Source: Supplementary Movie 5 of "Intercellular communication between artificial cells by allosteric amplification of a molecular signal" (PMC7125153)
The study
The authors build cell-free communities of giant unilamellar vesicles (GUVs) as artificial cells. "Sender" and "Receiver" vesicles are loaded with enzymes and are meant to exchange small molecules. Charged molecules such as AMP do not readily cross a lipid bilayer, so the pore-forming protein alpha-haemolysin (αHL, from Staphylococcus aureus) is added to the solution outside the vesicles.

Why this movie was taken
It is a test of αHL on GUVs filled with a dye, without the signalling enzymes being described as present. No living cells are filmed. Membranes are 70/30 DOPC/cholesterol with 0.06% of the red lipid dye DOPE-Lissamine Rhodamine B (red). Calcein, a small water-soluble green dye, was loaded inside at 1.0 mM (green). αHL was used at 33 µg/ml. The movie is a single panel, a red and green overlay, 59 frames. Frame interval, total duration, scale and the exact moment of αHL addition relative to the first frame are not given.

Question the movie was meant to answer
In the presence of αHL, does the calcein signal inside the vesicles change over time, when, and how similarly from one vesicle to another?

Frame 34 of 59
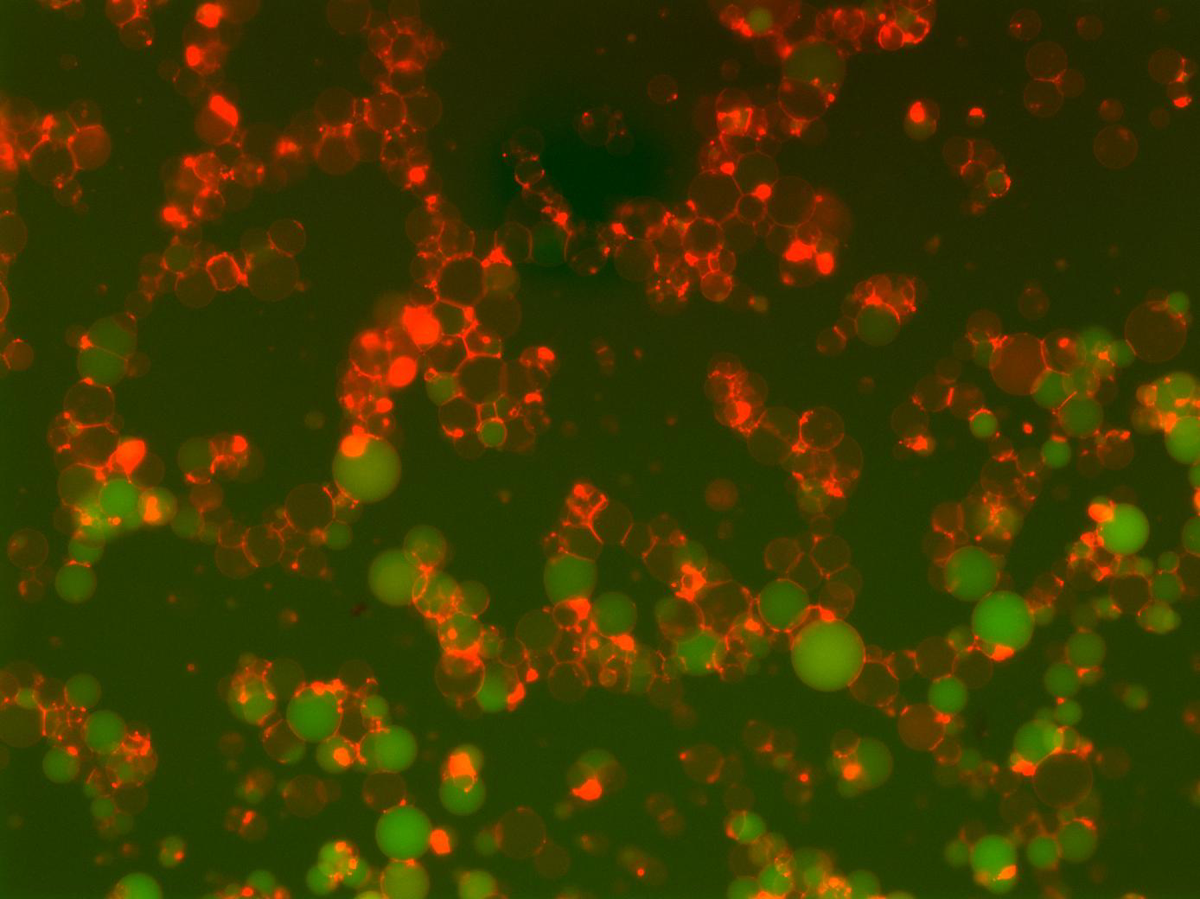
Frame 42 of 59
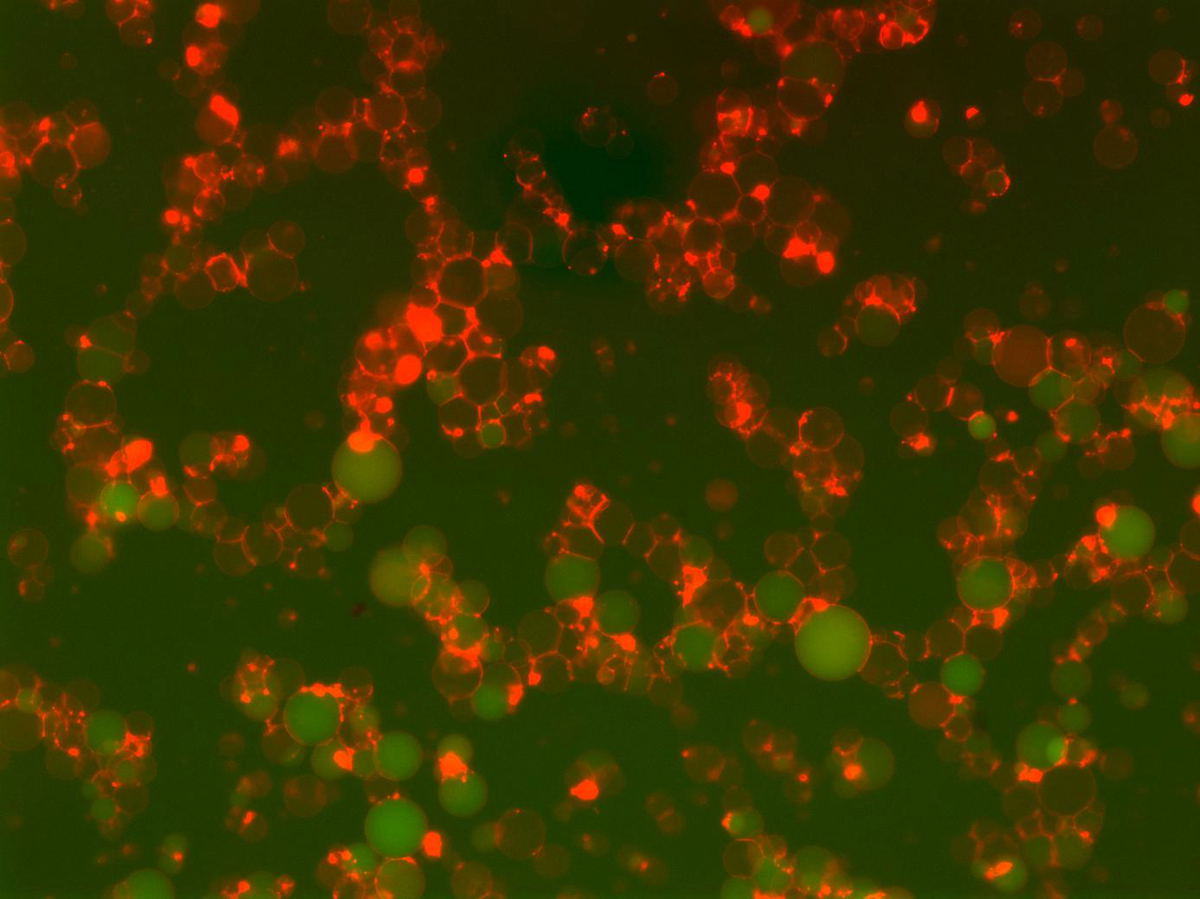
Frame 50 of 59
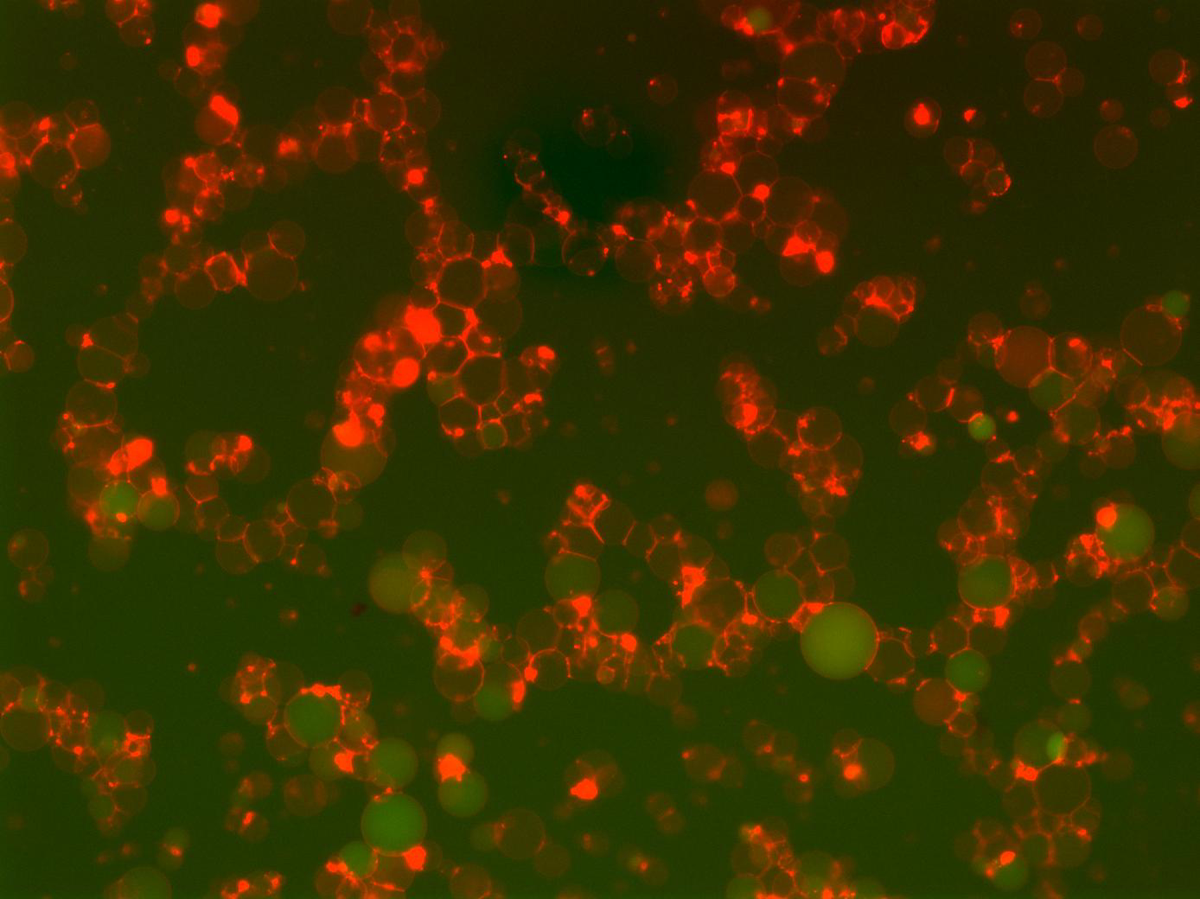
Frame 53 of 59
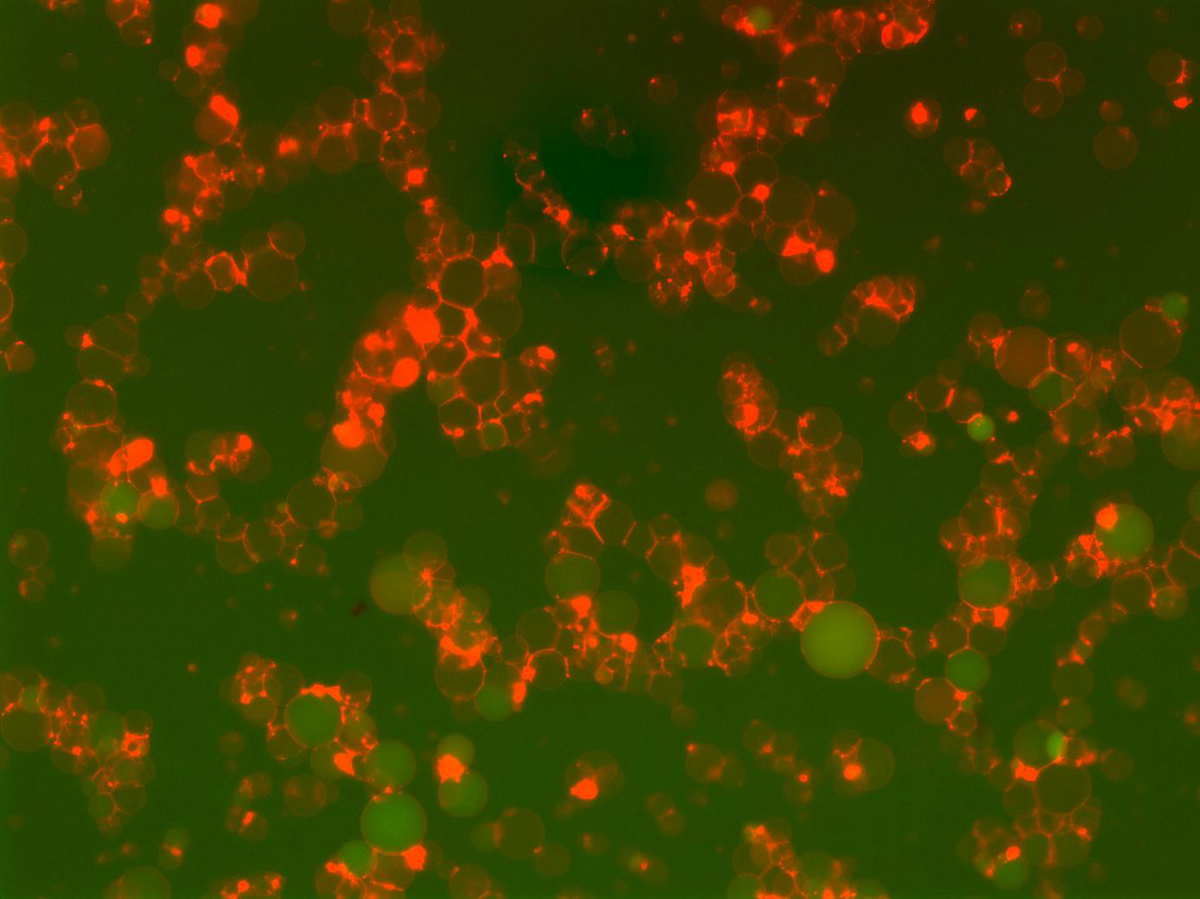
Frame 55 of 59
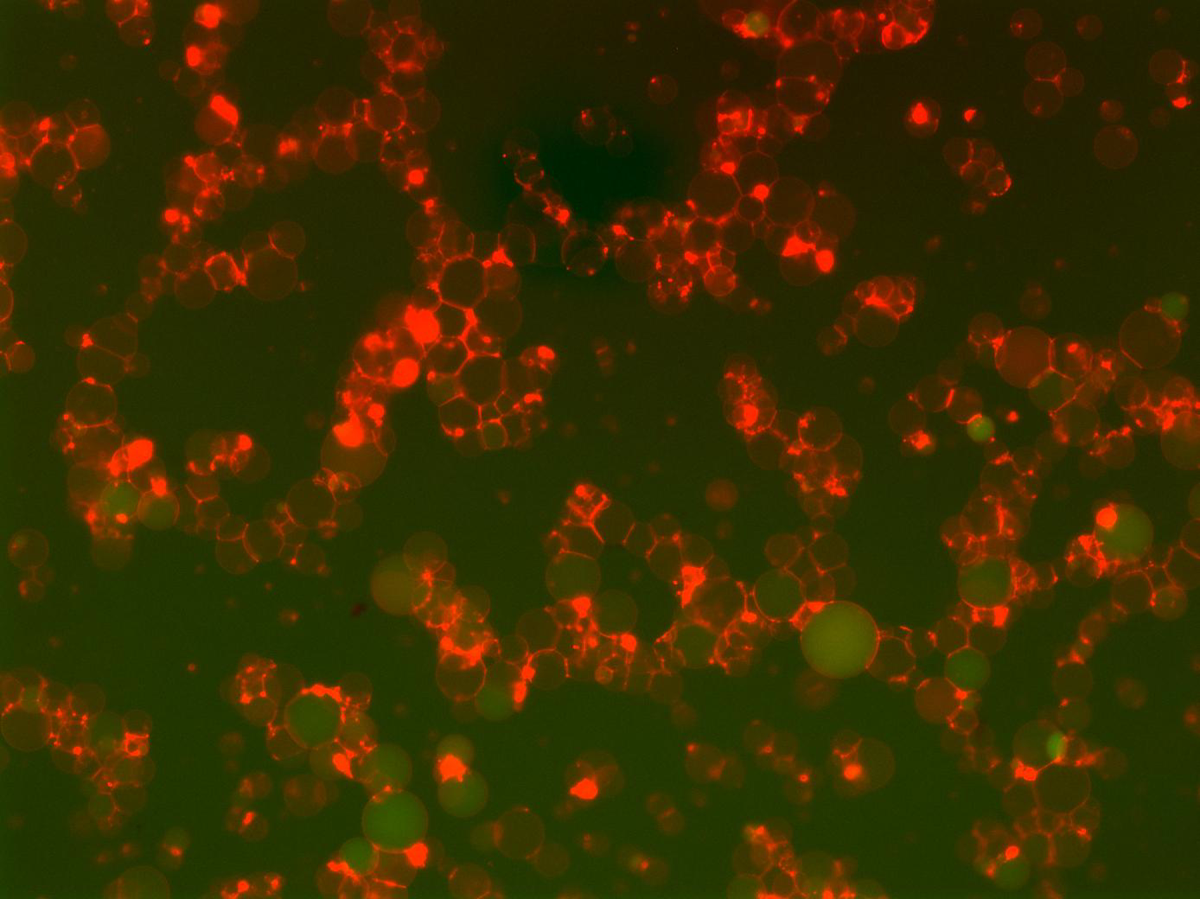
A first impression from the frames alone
One swollen vesicle loses over half its dye in one interval, shrinks slightly and keeps the rest. Frames: this vesicle is filled and enlarged through frame 42. At frame 44 it is much dimmer, slightly smaller and drawn toward its chain, still with a complete outline, and afterwards it fades only slowly. Established: osmotically swollen vesicles can tear briefly, eject contents and reseal. Inference: αHL pores that stay open should have drained the remainder at a similar fractional rate, so a tear and reseal fits better. If so, an intact outline after dye loss does not prove that αHL acted.

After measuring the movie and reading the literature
Swollen vesicle drops half its dye, shrinks slightly
One artificial cell that had been slowly swelling in a pore-forming toxin lost about half of its dye within one three-minute step while shrinking by about 5%, which may be a tear that resealed, although no tear was filmed and several neighbours emptied just as fast without shrinking at that step.

What cannot be tested comes first: there is no large trapped dye, no faster imaging and no movie without toxin, so neither a tear nor the cause of swelling is shown.

The event itself is real. A calcein-filled vesicle left of centre loses 53% of its background-corrected green signal between frames 43 and 44 (38.4 to 18.0). Its red rim contracts from 35.5 to about 33.6 px in the same interval and stays there. It jumps about 19 px towards its chain while the rest of the field does not move. The rim stays complete and interior red is unchanged, so focus, drift and display flicker do not explain it.

One premise of the first reader fails. The vesicle does not leak more slowly afterwards than before: fractional loss is about 12-13% per interval against 3.6%. It is slower only than the step.

The vesicle had swelled for some 40 frames, while signal times radius squared fell only about 30%, so most early dimming looks like dilution. A larger swelling vesicle collapsed entirely between frames 14 and 15. With the contraction, this favours a tension tear with partial resealing, at about 55%. A simple squirt is not enough: a 15% volume loss carries away about 15% of the dye. The remainder would need a hole open for tens of seconds, or repeated tears (estimate).

The counts limit this. Contraction at the step with dye retained appears in 1 of 7 vesicles with usable fits. B lost 81% in one interval and E drained over about eight, both at fixed radius. A shrank about 6%, but only after emptying. Of five vesicles with measured swelling, one shows the step with contraction, one collapsed, two emptied fast, and LLC faded smoothly. A large step is therefore ordinary here, and neither swelling nor shrinkage alone proves a tear. The claim that leakage need not be aHL's doing is not shown; aHL may itself cause swelling by admitting small outer sugar.

The source paper plots this. Supplementary Fig. 14 has a blue 40-42 um trace with a unique drop at 126-129 min, frames 43 to 44 at 3 min per frame; it matches this vesicle at r = 0.987 with no shift. The paper attributes heterogeneity to aHL insertion, leaky subpopulations or lamellarity and mentions no tear in what I read.

The nearest known work, on nystatin, already reports tension pores in sugar-loaded vesicles, and slow rupture with resealing or collapse. What is left as new is one vesicle under aHL.

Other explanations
1) Abrupt opening of many aHL pores without a tear, about 28%. For: B 68 to 13 in one interval at unchanged radius (21.8 to 21.7); D 22 to 9 with no repeatable radius change; C 33 to 12 and F 18 to 4 with the rim, if anything, growing; E 86 to 9 over 8 intervals at 31.1-31.5 px. A large step alone is ordinary here. Against: pores that stayed open should keep B-like kinetics (13, 5, 3, 2), while the target went from 53% to about 13% per interval and contracted at the step. 2) Pulling or rearrangement of the chain tore, flattened or deflated the vesicle, about 12%. For: it moved about 19 px towards the chain. Against: this could equally be recoil from a tear. 3) Focus, overlap or display change, about 3%. Against: sharp rim, unchanged interior red, same drop in the authors' own trace. 4) Fusion with an empty neighbour, about 2%. Against: radius fell, not rose.

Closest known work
Nearest: PMC5082891 (opened): nystatin with sucrose inside and glucose outside; transient tension pores, slow ruptures and fast ruptures in giant vesicles; in cell-vesicles, slow ruptures leak content, lose volume and reseal smaller. Same: small sugar outside and sucrose inside (this paper's stated solutions; those of Movie 5 itself are not separately listed), swelling, partial loss with a smaller intact outline, total collapse in another vesicle. Differs: nystatin not aHL, and tears were imaged directly. Left as new: only that one aHL-treated vesicle looks the same. PMC12464136 (opened): the smaller outer sugar enters faster, volume rises and the vesicle ruptures. PMC4197780 (opened): swell-burst cycles in hypotonic baths with partial solute loss and about 1 s pores; no toxin in the passages read. No aHL vesicle paper describing step loss with contraction came up in the searches (titles and abstracts only).

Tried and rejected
Green-edge radii after frame 43 were unreliable (scatter 30-33 px), so red-rim radii were used. A tracking census (103 tracks, 917 interval drops, median 4%, 20 above 30%, 14 above 50%) included mistracks: tr33, tr77, tr79 and tr91 were set aside as poor fits or jumps; H collapsed, and G, I and J could not be fitted for radius. So 7 is a chosen set with usable rims, not a random sample. Reference vesicles in checks were placed at wrong coordinates and are not used. A check could not fit 'right' and lost 'big' and 'bottom'. Bleaching was not separately measured. No repeated swell-drop cycle was seen in the target: radius stays 33.4-33.8 px after frame 44. Swelling is not specific to tearing: LLC swelled and faded smoothly. Contraction is not fully specific either: A shrank about 6% after emptying.

